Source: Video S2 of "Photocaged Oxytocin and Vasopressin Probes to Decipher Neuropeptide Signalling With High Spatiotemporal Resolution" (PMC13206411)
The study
The authors attach light-cleavable chemical cages to the neuropeptides oxytocin and vasopressin, and test the compounds in cell lines, primary rat neurones and acute mouse brain slices with and without light.

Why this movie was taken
It belongs to the slice tests of the coumarin-caged oxytocin DCMAC-OT. Sst-IRES-Cre mice received a Cre-dependent virus in auditory or anterior cingulate cortex, so somatostatin interneurones express the calcium indicator GCaMP6s (brighter when calcium rises) and a red protein, mBeRFP. One greyscale epifluorescence view of an acute cortical slice. Tests include 405 nm LED light (60 s) alone, DCMAC-OT (1 µM) in the dark, and both together; if this is S2, 10 µM oxytocin receptor antagonist is present. Printed clock 0 to 23 min, 230 frames (about 6 s apart by calculation). Scale bar 100 µm.

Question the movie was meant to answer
Does GCaMP fluorescence in these neurones change during light, caged compound or both, when, and in which cells?

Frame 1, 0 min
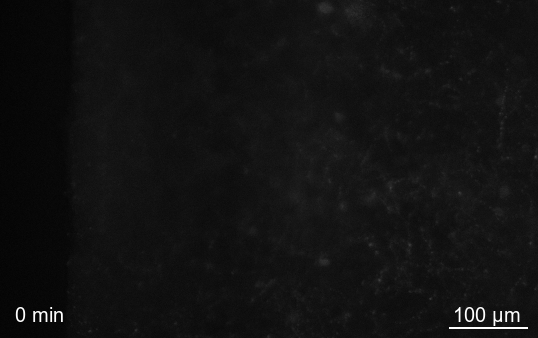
Somatostatin interneurones in this cortical slice appear to be resting at low calcium. A few somata glow faintly against the neuropil, and finer beaded processes, probably varicose axons or dendrites, lie mostly in the deeper tissue. The straight boundary with the dark bath is probably the pial surface. If so, the sparsely labelled band beneath it is layer 1, where Martinotti-type somatostatin cells normally send axons to inhibit pyramidal-cell apical dendrites.

In these neurones, GCaMP6s brightens when calcium enters through voltage-gated channels during spiking or is released from internal stores. Oxytocin can drive both routes: its receptor couples mainly to Gq, so phospholipase C produces IP3, which releases stored calcium, while modulation of ion channels can depolarise the cell. How many somatostatin cells respond depends on area and age: in young visual cortex slices, oxytocin drove depolarising current in 83% of them (PMC7846278). A true response here could therefore involve anything from a few cells to most.

The coumarin cage should keep oxytocin from activating its receptor until 405 nm light cleaves it. The experiment asks whether light or caged peptide alone is inert and whether together they raise calcium; if antagonist is present, a receptor-dependent rise should be blocked. This frame serves as a dim baseline. A single image cannot reveal ongoing firing, and dim cells may simply be quiet, deep or weakly expressing.

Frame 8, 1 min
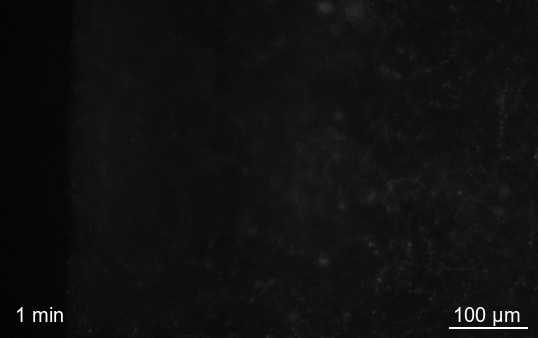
The somatostatin interneurones stayed quiet over this first minute: the same few somata and beaded processes keep their faint glow, and no soma shows a rise that stands out from frame-to-frame flicker. At most one pinpoint in the deeper processes flickers up for a single image. The whole field dims slightly, and the cell-free bath loses a larger fraction (about 16%) than the deeper tissue (about 8%). Bath without GCaMP cannot report calcium or indicator bleaching, so most of this fade probably comes from the illumination or camera rather than from a coordinated fall in calcium.

The steadiness argues against sustained bursting or large, slow store-release waves, which should outlast the roughly 6 s between images. It does not exclude sparse spiking, since a GCaMP6s transient after one or a few action potentials normally decays within a few seconds and could fall between frames. The frames do not show whether light or caged peptide has been applied yet, so this stretch serves best as a stable reference for later responses, not as evidence that either is inert.

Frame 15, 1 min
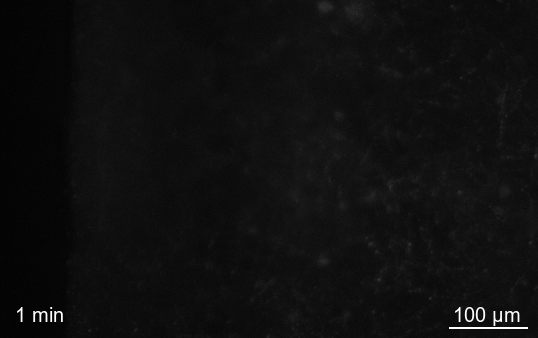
Some somatostatin interneurones are now showing brief local calcium activity in their processes, although no soma rises. About 12 s into this interval a short stretch of deep process brightens. Roughly another 12 s later two longer ones light up in the same image: a deep curved process, and one running parallel to the pia near the deep border of presumed layer 1. The border process is dark again by the next image and the deep one almost so. Events this brief, confined to thread-like paths while the bath stays level, fit a few spikes invading dendrites or axons, or local dendritic calcium entry. Their somata may lie out of focus.

There is still no sign of a sustained rise in any visible cell body, whether from prolonged firing or store release. The slight overall dimming continues and again includes the cell-free bath, so it is probably not a shared fall in calcium. Spontaneous transients like these, seen before any labelled compound, set the background against which a light- or peptide-driven response must be judged.

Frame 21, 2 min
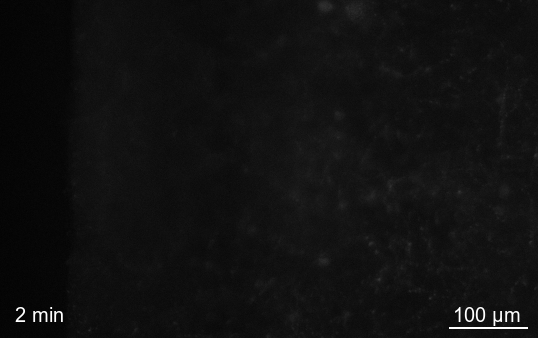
One somatostatin process or small cell body in the deeper tissue briefly raises its calcium early in this interval, and then the field is quiet again. A compact patch there brightens within one image, drops to less than half its peak by the next and lingers faintly, as a GCaMP6s transient after a short burst would. The visible cell bodies and the presumed layer 1 band show no rise of their own.

The earlier dimming now reverses in bath and tissue together. Bleaching does not reverse across a cell-free bath, so the baseline wander is probably in the illumination or camera, and it says little about resting calcium.

The persistent faint glow of the same somata probably reflects how much GCaMP6s each cell holds and how deep it lies, as much as its resting calcium. A mostly quiet population with occasional local events fits an acute slice, where many long-range inputs are cut but some spontaneous firing survives. It does not yet test the cage, because the frames do not show when peptide or light arrives.

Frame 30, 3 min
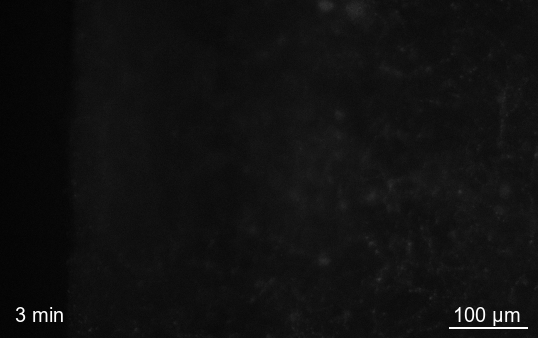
The somatostatin interneurones show no distinct somatic calcium event over these roughly 55 seconds. The visible cell bodies and beaded processes keep their faint glow, and overall brightness has settled. A spot beside the soma nearest the middle of the labelled field rises very slightly for two images, too little to call an event. Some fine processes look softer and one of the two somata at the field edge fades while its partner gains. Opposite changes in neighbours fit a small focus shift better than calcium leaving them.

Quiet fluorescence need not mean silence: in other slices, somatostatin cells fire persistently more often than other cell types (PMC5040712). Steady firing of that kind could hold GCaMP6s at a nearly constant level, because its slow decay blends successive spikes, and would look like rest here. The safer reading is a stable calcium state in the cell bodies, with no large bursts or prolonged store release detected. If oxytocin receptors are being engaged at all, the resulting calcium change is too small or brief to see.

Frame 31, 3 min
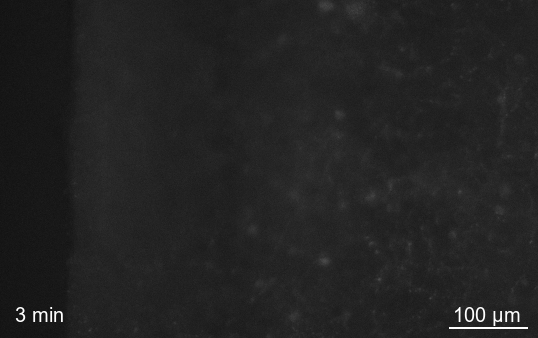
The slice is now probably under the 405 nm LED, so this first large change is mostly optical rather than a calcium response. The cell-free bath brightens along with the tissue, which intracellular GCaMP6s cannot explain. Violet light can excite tissue autofluorescence and scatter into the camera; if DCMAC-OT is already present, its coumarin could also glow in solution.

Several somatostatin somata also stand out more clearly, including some barely visible before, while the fine processes gain little. A calcium rise in those cells is possible. However, 405 nm also excites the calcium-free form of GCaMP, and mBeRFP might contribute if its emission reaches the camera, so cell bodies holding much indicator or red protein could brighten without any change in calcium.

The test comes when the light goes off: an optical contribution should vanish at once, whereas raised calcium in particular cells could persist. Whether caged peptide is present cannot be told from this frame.

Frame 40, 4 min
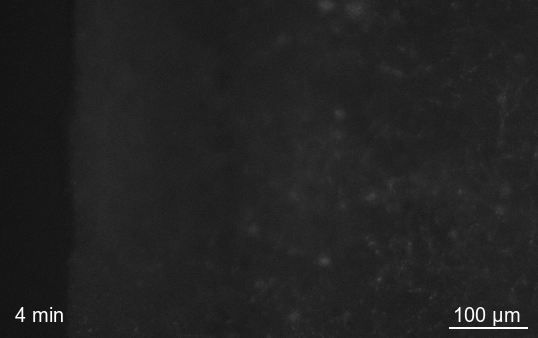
The somatostatin interneurones show no growing somatic calcium response over these roughly 50 seconds of probable violet light. The cell bodies that stood out at the previous time point hold their level, and no new soma brightens. One long, bent process in the deeper tissue lights up in a single image about 20 s in and is gone by the next, resembling the brief process events seen before the light. That event also shows that a calcium rise can still be seen under violet, presumably because the imaging light keeps exciting GCaMP6s.

There is no abrupt drop in the bath or tissue, so the light-off test set out earlier cannot be applied yet; the 405 nm LED may still be on. If active oxytocin were building up and recruiting Gq signalling, I would expect selected somata to climb over tens of seconds. Their flat signal instead fits a mainly optical step. One process transient is no more than the spontaneous background. A modest somatic rise could still be hidden, and absent peptide, slow uncaging or receptor block would all look the same here.

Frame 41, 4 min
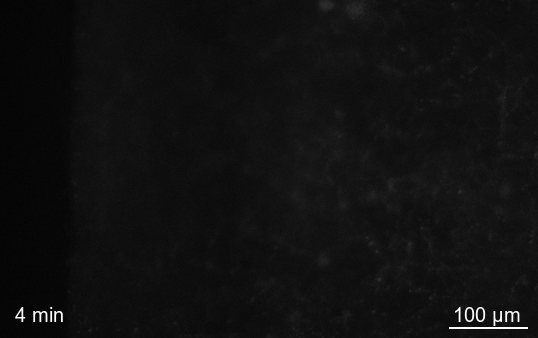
The somatostatin interneurones hold no calcium rise after the violet light, which has probably just gone off. Bath and tissue darken together, and the somata that had stood out most sink back, so the light-off test favours a mainly optical step. Its length, ten images or about a minute, fits the 60 s LED exposure.

Two of those small somata now stand out less than they did before the light, one by about a third, while the pair at the field edge keeps its contrast against the neuropil. The surrounding layer 1 tissue is also slightly below its earlier level, so this undershoot is probably optical, for instance fluorophores briefly dimmed by violet light. A short fall in calcium in those cells is possible. Cell bodies that show well only under violet probably contain plenty of calcium-free GCaMP6s, or mBeRFP, so they may be expressing cells at low resting calcium rather than cells that had just responded.

A small rise could have been missed. Gq signalling and network effects can also develop over minutes, so the coming minutes matter. Whether this was light alone or light with caged peptide remains unknown.

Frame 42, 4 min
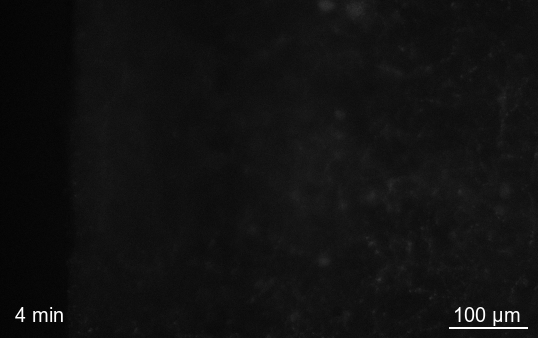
The somatostatin interneurones stay near their resting calcium after the violet light, with no clear delayed response so far. The small soma midway between the pia and the deeper beaded processes regains contrast, but only back to the level it held before the light, and the presumed layer 1 tissue brightens with it. This is therefore a recovery from the brief undershoot at light-off, shared by tissue and cells, and not a new calcium rise. So quick a recovery, within about 6 s, would fit reversible dimming of fluorophores by violet light.

The bath hardly changes, and no process lights up in this interval. The cells therefore show no strong after-effect of violet light, such as the sustained calcium overload that severe phototoxicity can cause. This would fit light given alone, but too little active oxytocin, receptor block or a slow Gq response could look the same this soon afterwards.

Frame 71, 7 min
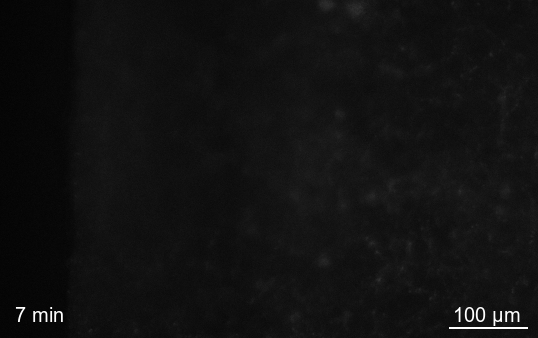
The somatostatin interneurones show no somatic calcium response over these nearly three minutes after the presumed violet light, but several of their processes fire off brief local transients. The process along the deep border of presumed layer 1, already active before the light, brightens twice, two minutes apart. A short deep process brightens four times within about 90 s, and a longer curved one once, together with a diffuse patch beside it. Each lasts about one image. Recurrence along the same paths shows real structures, probably dendrites or axons carrying sparse spikes.

The cell bodies do not rise; one of the field-edge pair fades while the other gains slightly, and beaded processes soften, as focus drift with some bleaching would produce.

Gq-driven store release usually appears within seconds to a minute or so of receptor activation, so a robust somatic response should have shown by now. Light given alone would explain this most simply. The process events resemble the pre-light ones; their number is too small to say whether light made them more frequent. Receptor block, too little freed peptide or few receptor-bearing cells remain possible.

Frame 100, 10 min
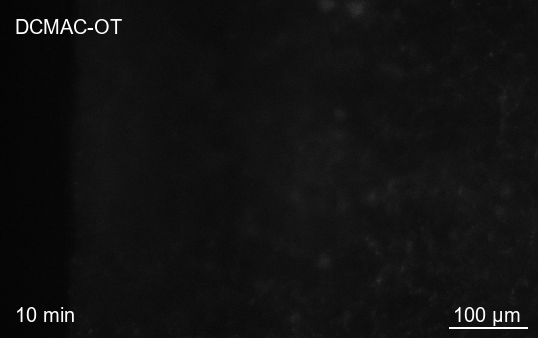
The somatostatin interneurones keep stable somatic calcium as DCMAC-OT arrives, announced by a label from about 8 min onward. Over roughly two minutes of labelled exposure no soma rises. The one event is brief and weak: a short process near the deep border of presumed layer 1 brightens about a minute after the label appears, then fades, much like the transients seen before any compound. The small soma nearer the pia and one of the field-edge pair fade slightly and fine processes soften, as slow bleaching and focus drift would produce.

This is what an intact cage predicts: the coumarin group probably stops oxytocin from fitting its receptor, so Gq signalling is not triggered. It also suggests that the imaging light frees too little peptide to matter. However, the compound may still be diffusing into the tissue, and if antagonist is present, the receptors would stay silent even if some free oxytocin leaked.

The label makes the earlier violet exposure most likely light alone, so coumarin glow now looks an unlikely cause of the bath brightening then.

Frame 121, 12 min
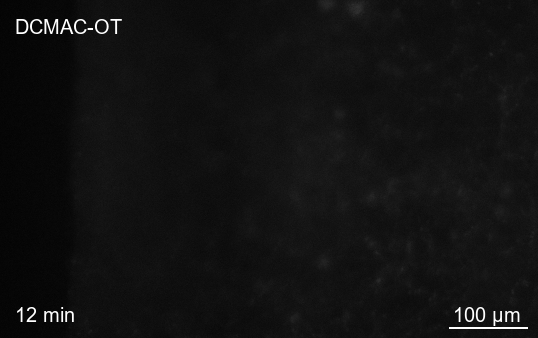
The somatostatin interneurones keep stable somatic calcium through about four minutes of labelled DCMAC-OT exposure. The somata nearer the pia and one of the field-edge pair only fade slightly, and no new cell appears. A short deep process brightens faintly for one image late in this interval; it lies where a similar flicker occurred in the first minutes, so it needs no compound to explain it.

This weakens the objection that the compound had not yet reached the cells. A peptide of this size should diffuse through the superficial tissue within tens of seconds to a few minutes, so bath exchange is probably the slower step, although binding of the coumarin group to membranes could delay it. The caged peptide therefore seems to have little agonist activity in the dark on these cells, and process activity is if anything sparser than before. Receptor block, if antagonist is present, or a lack of receptor-bearing cells in view would give the same silence, so the next violet exposure is the more informative test.

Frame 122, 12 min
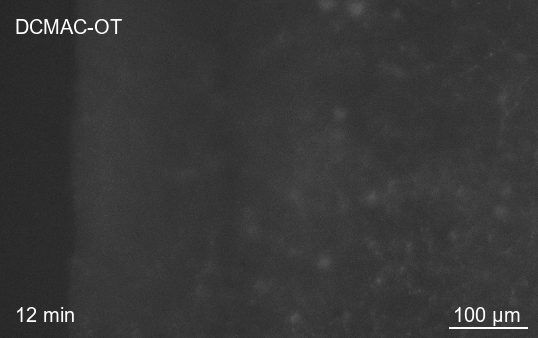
The caged oxytocin is probably now being photolysed in the slice: bath and tissue brighten together, this time with DCMAC-OT labelled as present. The step is about twice that of the earlier exposure, and the extra light is nearly equal in bath and tissue, so it probably comes from coumarin fluorescing in solution, which would confirm that the compound is there. Light should break the bond between coumarin and peptide, freeing oxytocin close to any receptors, and Gq signalling could follow within seconds unless antagonist occupies them.

One somatostatin process already shows a calcium rise: the path running beside the deep border of presumed layer 1 lights up along some 170 µm. It is the same process that flashed before and after the first exposure without compound, so this could be chance. It has also come within the first image of light, very early for freed peptide to accumulate.

Several somata stand out again, probably from violet-excited calcium-free GCaMP6s or mBeRFP, as before. A convincing oxytocin effect would be selected somata climbing during the exposure, or staying above their earlier level once the light goes off.

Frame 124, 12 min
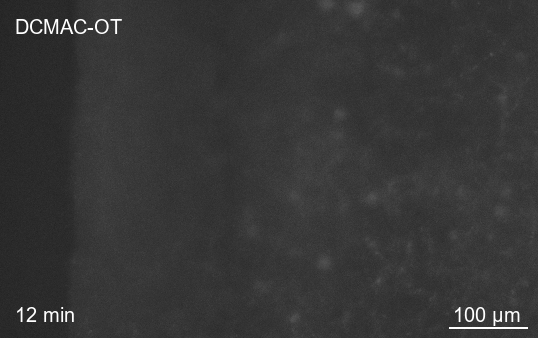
The somatostatin interneurones show no somatic calcium rise over these roughly 12 seconds of probable violet light with DCMAC-OT present. The brighter somata and the pair at the field edge hold their level, and no cell climbs. The process beside the deep border of presumed layer 1, which had lit up as the light came on, falls back into the neuropil by the next image. So its calcium transient was brief, as in its earlier spontaneous events, and did not begin a sustained response.

The bath stays bright, dimming only a percent or two, so the light is probably still on.

Peptide may still be accumulating: each photolysis event is fast, but the freed concentration depends on the total light dose, and receptor binding and IP3 production add delay. In a companion recording of this study, presumably without antagonist, the first cell bodies respond after about 10 to 15 s of the equivalent light. The lack of a response here is therefore not yet decisive between receptor block and too little oxytocin so far.

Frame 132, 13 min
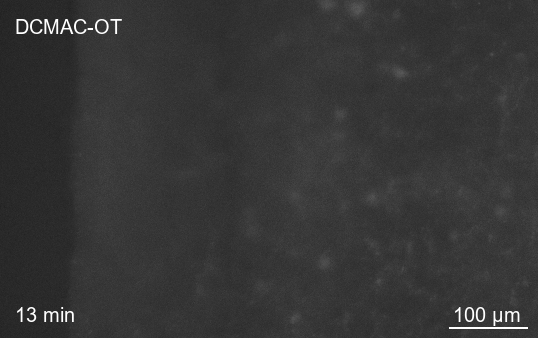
One somatostatin interneurone now shows the first distinct somatic calcium rise of the recording, about a minute into the probable photolysis of DCMAC-OT. This soma, in the deeper tissue near the pair at the field edge, roughly triples its contrast within one image interval, with a diffuse halo on its pial side that is probably its out-of-focus dendrites and axon. Neighbouring somata and the bath stay nearly level, so a change in illumination cannot explain it.

The process beside the deep border of presumed layer 1 also flashes twice in this interval, the second time in the same image as the soma. Three flashes in one minute are more than its earlier pace of one every few minutes, so the combined exposure may be raising its activity, though the numbers are small.

The abrupt rise fits a burst of spikes or IP3-driven store release. But in a companion recording, presumably without antagonist, over twenty somata respond during the equivalent exposure, mostly within its first half and most far more strongly. A single late responder falls well short of that. It could be spontaneous firing or a residual effect; if antagonist is present, oxytocin receptor signalling becomes less likely.

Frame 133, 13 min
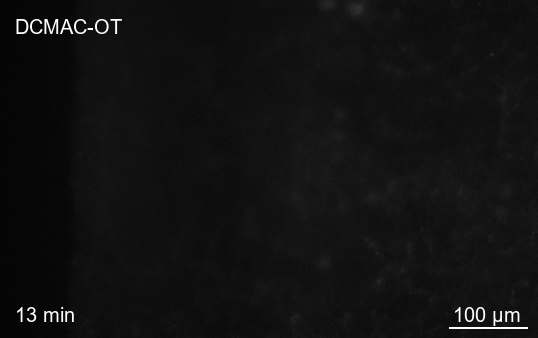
The somatostatin interneurone that had responded has cleared its calcium, just as the violet light probably went off. Bath and tissue darken together, so much of the dimming is optical, but the soma's contrast is back at its level before the light. Its transient therefore ended within about 6 s of being seen, as pumps and exchangers remove calcium after a short burst of spikes. In the companion recording, presumably without antagonist, strongly responding somata took several images to fade, and a few still glowed after light-off.

The process beside the deep border of presumed layer 1 is also dark again, while another short process nearby shows a faint rise. No other soma stays raised.

Freed oxytocin should outlast the light until it diffuses or washes away, so a strong receptor response could still continue or recur. A single brief transient instead leans towards spontaneous firing or weak, short-lived activation. Receptor block would also fit this lack of recruitment, if antagonist is present.

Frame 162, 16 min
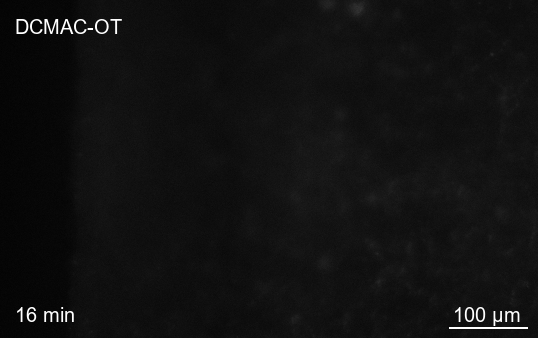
The somatostatin interneurones keep stable somatic calcium for about three minutes after the probable uncaging, with no delayed or spreading response. The cell that brightened late in the light does not rise again, and the visible somata hold or fade slightly as before.

Their processes still show scattered brief events. The one beside the deep border of presumed layer 1 flickers weakly about 12 s after the light, then stays dark. Later, one ascending from between the pia and the field-edge pair brightens three times within about a minute, followed by a faint flash of a different short process. These resemble the transients seen before any compound, in kind and roughly in number, so they give no clear sign of a lasting drive.

This weakens the case that the single somatic transient was driven by oxytocin. Freed peptide should linger for some time in a slice. The companion recording, presumably without antagonist, shows that the same treatment can recruit many somata within seconds, so their absence here favours receptor block. Rapid desensitisation would not explain why no others responded at all. Fewer receptor-bearing or responsive cells in this slice remains possible.

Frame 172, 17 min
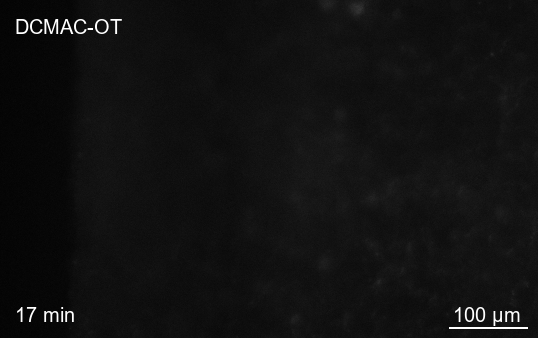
The somatostatin interneurones stay at a stable calcium level through this further minute, now about four minutes after the probable uncaging. The pair at the field edge and the small soma nearer the pia hold within flicker, and the cell that brightened late in the light does not rise again. No process lights up in this interval, and the presumed layer 1 band stays diffuse.

A slow Gq response that builds over minutes is therefore becoming less likely, and freed oxytocin is probably being diluted by diffusion and bath flow, so the window for a late effect is closing. Silence here cannot by itself separate receptor block from too little freed peptide or few receptor-bearing cells. It also cannot exclude effects on firing too small to move GCaMP6s visibly.

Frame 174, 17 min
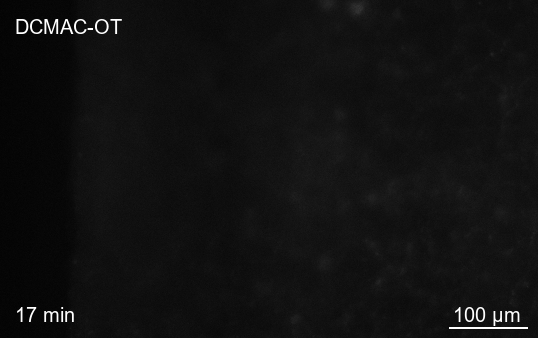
A somatostatin interneurone, or a few acting together, fires a brief calcium event that fills a whole axonal field, visible in one image and gone by the next. A diffuse cloud spreads over roughly 250 µm of presumed layer 1, edged by a beaded line just beneath the pia. At the same moment a second patch brightens some 250 µm below the pia, with fine threads radiating from it. The bath and the deepest tissue stay level, so this is not a change in illumination.

The layout matches a Martinotti cell, whose axon ramifies near its soma and again in layer 1 (PMC6627222), although its cell body is not in focus and two separate cells could coincide. If so, a burst of spikes has just invaded the axon and would release GABA onto pyramidal-cell apical dendrites. Layer 1 looked empty before only because these axons are dim at rest.

The event comes about four minutes after the light and does not persist, so it looks spontaneous rather than driven by freed oxytocin. It shows that at least some labelled cells in this slice can still produce large calcium signals.

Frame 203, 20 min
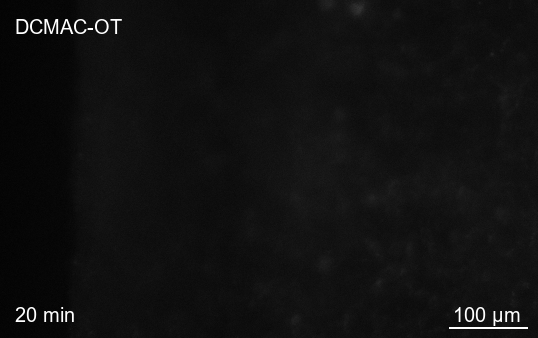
The somatostatin interneurones show no somatic calcium response over these nearly three minutes, now about seven minutes after the probable uncaging. The late responder does not rise again, and the visible somata and deeper beaded processes fade or soften slightly, as slow bleaching or focus drift would produce.

Their processes continue to fire brief local transients. Around 18 min the path beside the deep border of presumed layer 1 lights up strongly along its full length for one image, and again more weakly less than a minute later; another process nearer the cut end of the field brightens just before. The strong flash follows the same course, with the same bright end points, as the ones seen during light and before compound. It therefore belongs to one recurrently active dendrite or axon, and needs neither violet light nor freshly freed peptide to reach that size.

A delayed oxytocin response is now unlikely in the visible cell bodies. With a companion recording, presumably without antagonist, showing that the same protocol can recruit many somata, receptor block is the likeliest reading if antagonist was given, though a less responsive slice cannot be excluded.

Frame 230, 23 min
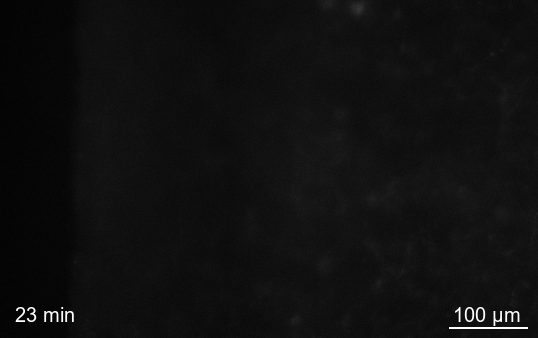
The somatostatin interneurones keep stable somatic calcium to the end of the recording, about ten minutes after the probable uncaging. Two brief transients in separate deep processes occur early in this last stretch, and then nothing distinct. The DCMAC-OT label is missing only from the final image, so the movie cannot show what washout does.

Across the movie, no visible soma shows a sustained calcium rise to light, caged peptide or both. One soma fires a single brief transient late in the combined exposure, while scattered processes, and once a whole layer 1 axonal field, show brief events before, between and after the treatments. The slice is therefore sparsely active and able to signal. In the companion recording, presumably without antagonist, over twenty somata respond to the combined exposure and almost none otherwise. Against that, the near-absence of somatic recruitment here fits receptor block if antagonist was present. A slice with fewer receptor-bearing cells remains possible, since the two recordings come from different tissue. The continuing activity argues against gross damage from light or compound.

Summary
Somatostatin interneurones inhibit their neighbours, and their GCaMP6s reports calcium entering during spiking or leaving internal stores. Oxytocin can drive both through its Gq-coupled receptor; the coumarin cage should prevent this until 405 nm light frees the peptide.

The cell bodies stayed stable and dim throughout, while fine processes showed scattered transients of about one image from the first minutes to past 20 min. From about 3 to 4 min, probable violet light brightened the cell-free bath along with tissue and somata, and all fell back together, so that step was mainly optical. DCMAC-OT, labelled from about 8 min, produced no somatic rise in the dark. A second exposure (about 12–13 min) gave a step twice as large, equally in bath and tissue, probably from coumarin fluorescence. In its last image one deeper soma tripled its contrast, then returned to rest within about 6 s. At about 17 min a whole axonal field in presumed layer 1 lit up once, with a deeper patch. Slow fading and softening of somata and processes probably reflect focus drift and bleaching.

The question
Neither light alone nor caged compound in the dark raised calcium in any visible soma. Light with compound gave one brief rise, in one deep soma near 13 min, and nothing sustained followed to 23 min. Process transients occurred in every condition.

A companion movie of the same protocol in another slice shows what a response looks like: the same detection threshold finds 22 somata rising during light with compound, starting about 10–15 s in, none at baseline or in light alone, and one in the dark with compound. The present movie has one soma against 22. This fits receptor block if it is Video S2 and the companion is S1, and makes failed uncaging less likely. It is not proof: the slices differ, the companion was more active at rest, the labels do not mark light or antagonist, and small rises could be hidden.

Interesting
1. One process about 110–190 µm below the pia, running parallel to it for some 170 µm, flashed nine times. Four flashes fell within about 75 s from the start of the second exposure; none fell in the first. Chance clustering, a direct effect of the illuminated compound, or oxytocin acting despite antagonist (including through vasopressin receptors) could explain this (low confidence, one process). Repeats with light plus cage alone, and with vasopressin-receptor block, would test it.

2. The layer 1 axonal field is nearly invisible at rest but fills with calcium in one image near 17 min, together with a patch some 250 µm below the pia. This is probably one Martinotti cell bursting (moderate confidence); two cells coinciding is possible. Faster imaging, or filling the cell, would show whether soma and layer 1 axon fire together.

3. Several somata stand out mainly under violet light. They may be expressing cells at low resting calcium, or cells revealed by mBeRFP (moderate confidence). Imaging mBeRFP separately, then applying potassium or ionomycin, would show whether they are healthy, quiet cells that can respond.

